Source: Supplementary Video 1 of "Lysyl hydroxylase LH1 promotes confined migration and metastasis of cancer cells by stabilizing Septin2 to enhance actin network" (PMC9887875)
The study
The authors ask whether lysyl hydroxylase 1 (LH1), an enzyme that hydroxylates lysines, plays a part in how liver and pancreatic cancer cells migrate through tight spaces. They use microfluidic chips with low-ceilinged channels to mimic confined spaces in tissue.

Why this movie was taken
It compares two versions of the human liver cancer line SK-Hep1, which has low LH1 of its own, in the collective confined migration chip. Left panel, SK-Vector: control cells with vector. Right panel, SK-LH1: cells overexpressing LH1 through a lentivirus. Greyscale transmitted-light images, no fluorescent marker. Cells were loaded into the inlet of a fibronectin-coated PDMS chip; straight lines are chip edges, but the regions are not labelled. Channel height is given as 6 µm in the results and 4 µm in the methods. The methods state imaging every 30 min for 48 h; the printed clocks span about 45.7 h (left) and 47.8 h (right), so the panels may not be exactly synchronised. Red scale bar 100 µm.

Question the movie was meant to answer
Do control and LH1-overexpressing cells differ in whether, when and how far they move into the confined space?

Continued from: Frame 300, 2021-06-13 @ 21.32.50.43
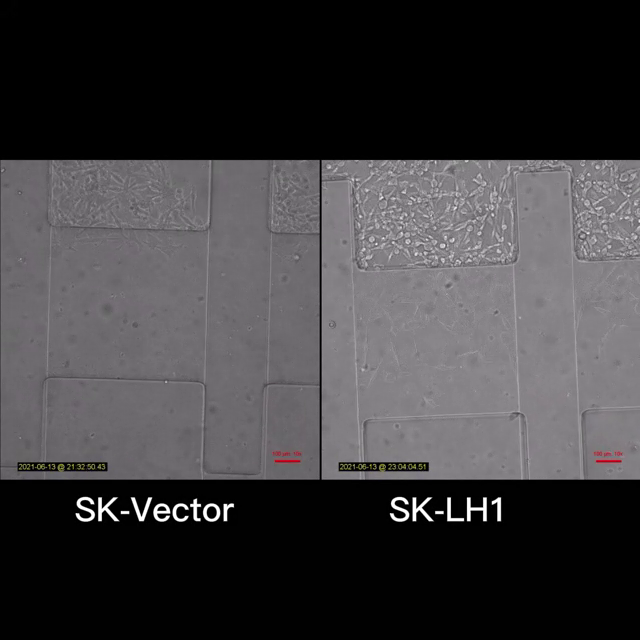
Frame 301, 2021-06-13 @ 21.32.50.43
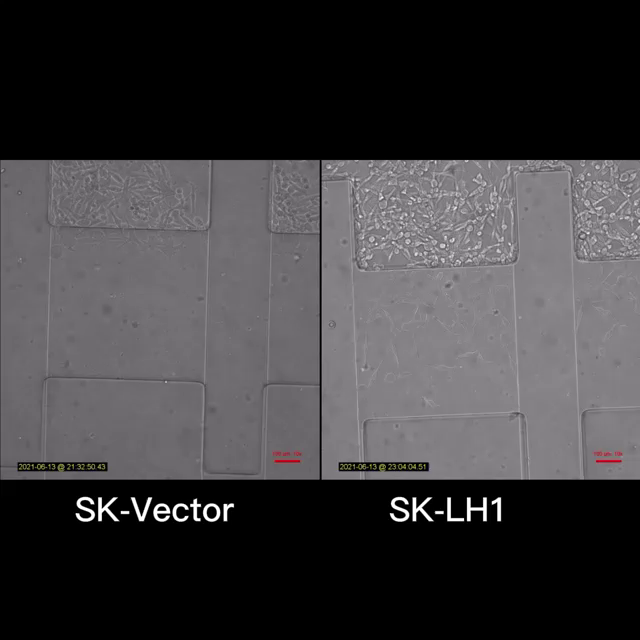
No biological time has passed, since both clocks are unchanged. The crisper outlines are the same cells in finer detail, not new protrusions or movement.

The sharper view strengthens the last reading. In the confined space, SK-LH1 cells look more like whole flattened cells, with angular bodies and tapered processes. One about 350 µm in is stretched mostly across the channel, while others nearer the side lie along it, so their traction is probably still only partly aligned. Some appear to touch, but the small branched leader near the far chip edge stands alone, which favours a loose network over a sheet. Nuclei remain unresolved.

SK-Vector cells just past their entrance also show pointed, branching ends, still within about 100 µm, and some may be whole cells rather than processes. Deeper in, I see only debris. Missed cells there are now less likely, though this panel's weaker contrast could still hide very thin ones.

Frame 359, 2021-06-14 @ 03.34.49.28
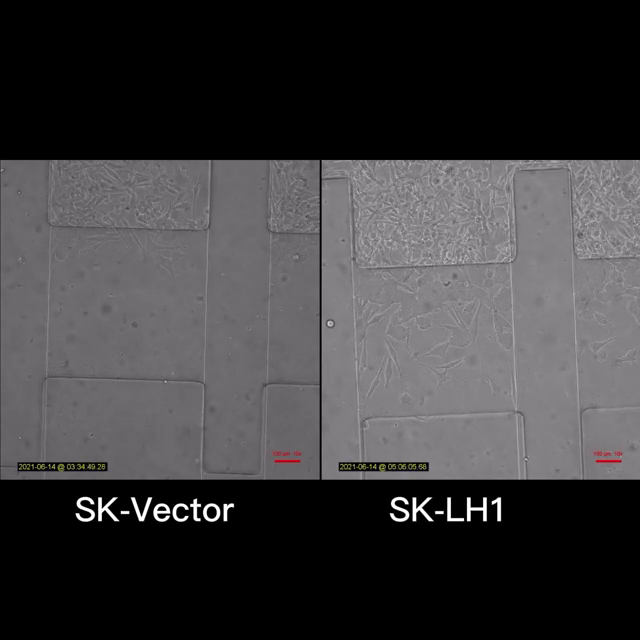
The first SK-LH1 cell has now crossed the whole confined space and probably left it. On their clock the small branched leader brings its front to the far chip edge by 00:34, straddles it as a compact body by 01:04, and from 01:35 appears as a bright, thick shape on the exit side, with nothing left behind it. That is what a flattened cell should do on reaching higher ceiling: it can round up again as it pulls its rear out. A second cell, rounded beside the wall near the far corner, seems to slip over the edge about 05:06. Behind them, sharper focus shows broad-bodied, tapered cells filling in to about 500 µm, strengthening the case that whole cells and their nuclei have passed. They keep changing shape and direction, some touching at their tips around open gaps, which fits individual traction within a loose network, not a sheet.

SK-Vector cells also advance: spindle-shaped and branching cells extend inward, taking their reach from about 115 to 190 µm, roughly 12 µm/h. Control cells can therefore invade this space.

At a matched clock near 03:35, SK-LH1 has covered at least three times the distance, and the channel's length now caps its side of the comparison. Starting density remains a competing explanation.

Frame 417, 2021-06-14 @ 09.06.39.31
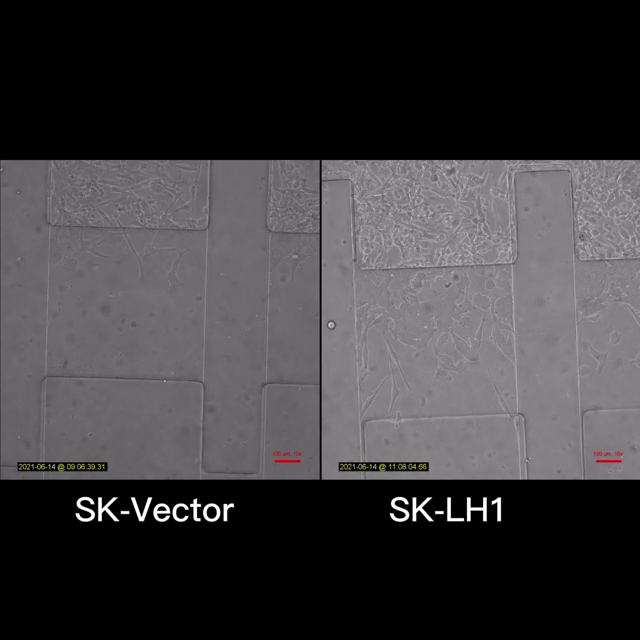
SK-LH1 cells keep arriving at the far end of the confined space and going out. A rounded cell about 530-560 µm in flattens, straddles the far chip edge near 08:07 on their clock and by 09:07 lies as a spread outline beyond it. At the end of the interval another rounded body bulges over the edge with a bright protrusion already outside, consistent with a body squeezing through after its front has anchored; it could be a new cell or one returning. Slender cells at both sides stretch along the channel until their tips reach the edge, nearly 600 µm in, probably using long, aligned adhesions and actomyosin tension. Behind them, followers form broad, rounded or angular outlines that touch more often. Some may be wide lamellae or cells rounding for division, though I see no clear division. Crowding narrows the gaps, but the leaders remain separate.

SK-Vector cells also extend inward. A large branching cell and its neighbours lengthen their processes, taking their reach from about 190 to 250 µm, roughly 11 µm/h. Similar processes reach about 200 µm in the neighbouring channel.

At a matched clock near 09:07, SK-LH1 spans the channel, at least 2.4 times as far. The far edge now limits this comparison, and starting density remains unresolved.

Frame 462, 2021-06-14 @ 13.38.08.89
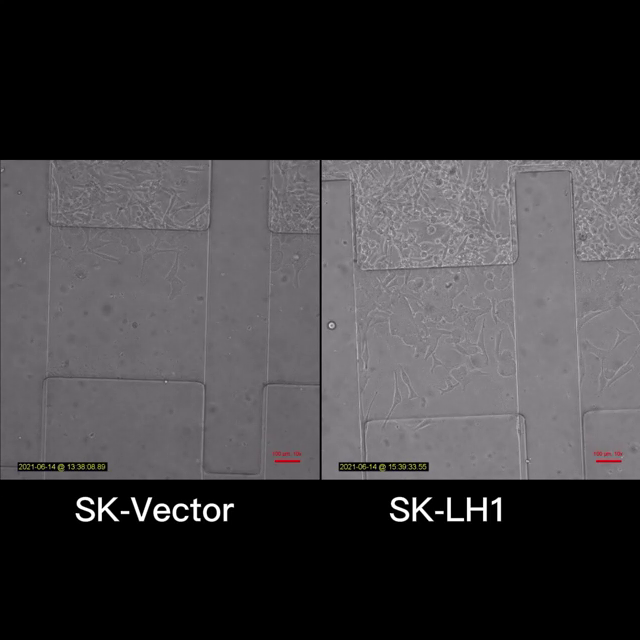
More SK-LH1 cells leave the confined space at its far end. The rounded body that straddled the edge slips through and becomes a long spindle lying just outside. At the opposite corner, the slender cell whose tip had touched the edge moves its body out: a triangular cell appears beyond the corner while only a straight, thin tail remains inside, which then shortens and disappears, leaving an elongated cell along the outer wall. This is the expected sequence of front anchorage, body transfer and rear release. Two long cells on the first side shorten their rears, leaving their bodies nearer the exit, with one tip across the edge. Central followers spread forward from about 430 to 490 µm, touching but leaving gaps.

SK-Vector cells also progress. An angular, probably whole cell ahead of the large branching one takes their reach to about 280 µm, about 7 µm/h, and a rounded, granular cell near the wall drifts in to about 185 µm and stops; it may be dividing or dying.

At a matched clock near 13:38, SK-LH1 has covered at least twice the distance, its exits capping that ratio. The neighbouring channels differ the same way, about 500 against 215 µm; starting density remains unresolved.

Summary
SK-Hep1 cells enter the low channel by attaching to fibronectin, spreading, extending thin protrusions, and then bringing their flattened bodies, and probably nuclei, after them. Actomyosin may do this pulling, but the movie does not report it, and in stiff silicone channels blocking contraction can leave cell speed unaltered (PMC9110550). Both lines begin round at 15:53 on 12 June. By 22:25 many SK-LH1 cells are spindle-shaped and keep short processes in the gap, while SK-Vector cells are mostly round in the same focus; they spread mainly after midnight. On the SK-LH1 clock, the front reaches about 145 µm by 05:00 on 13 June, a first separate cell is inside by about 06:30, and the front is at about 400 µm by 18:02 and 550 µm by 23:04. The leader crosses the far edge, nearly 600 µm in, around 01:00-01:35 on 14 June, and several more exits follow. The first probably whole SK-Vector cell is inside by about 10:30 on 13 June, at 100 µm; the front is at 115 µm by 21:30, 190 µm by 03:35 and 280 µm by 13:38 on 14 June. In both lines, cells advance as individuals or a loose network. Nuclei are never resolved.

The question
The movie answers this partly. Both lines enter, so LH1 overexpression is not required, but SK-LH1 cells enter earlier, in greater numbers and farther. The difference is not only a late start: SK-LH1's front covers about 145 to 550 µm in 18 h, whereas SK-Vector's takes some 27 h to go from 100 to 280 µm. SK-LH1 cells leave the channel; no SK-Vector cell gets halfway. The last frames show this best, and the neighbouring channels agree. Exact entry times are uncertain because focus and contrast change. The cause is unsettled: SK-LH1 started about 1.7 times denser at the entrance, one field per line is shown, and there is no unconfined control. The result fits LH1 promoting confined migration without proving it.

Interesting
First, SK-LH1 cells spread hours earlier than controls, before any cell body enters (22:25, 12 June). LH1 may affect adhesion or general motility, perhaps through secreted collagen, as well as or instead of squeezing itself. Confidence is moderate for the earlier spreading, low for LH1 as its cause, given density and possible loading differences. Matched-density spreading assays on open fibronectin, with catalytically inactive LH1, would test this.

Second, invaders stay separated by gaps despite the "collective" chip, touching mainly through processes (last frame). They may be independent migrators following one another rather than a cohesive sheet, which would suit a line described as mesenchymal (PMC4206444). I am fairly confident of the gaps, less so of weak junctions. Cadherin staining and tracking of labelled cells would test it.

Third, SK-LH1 cells do not just reach the far edge but pass it. One does so at a corner, its body outside while a thin tail remains inside and is then withdrawn. Rear release may be a separate, slow step in leaving confinement. Confidence is high for exits, low for the mechanism because few cells show it. Nuclear, actin and adhesion reporters at the exit would test it.

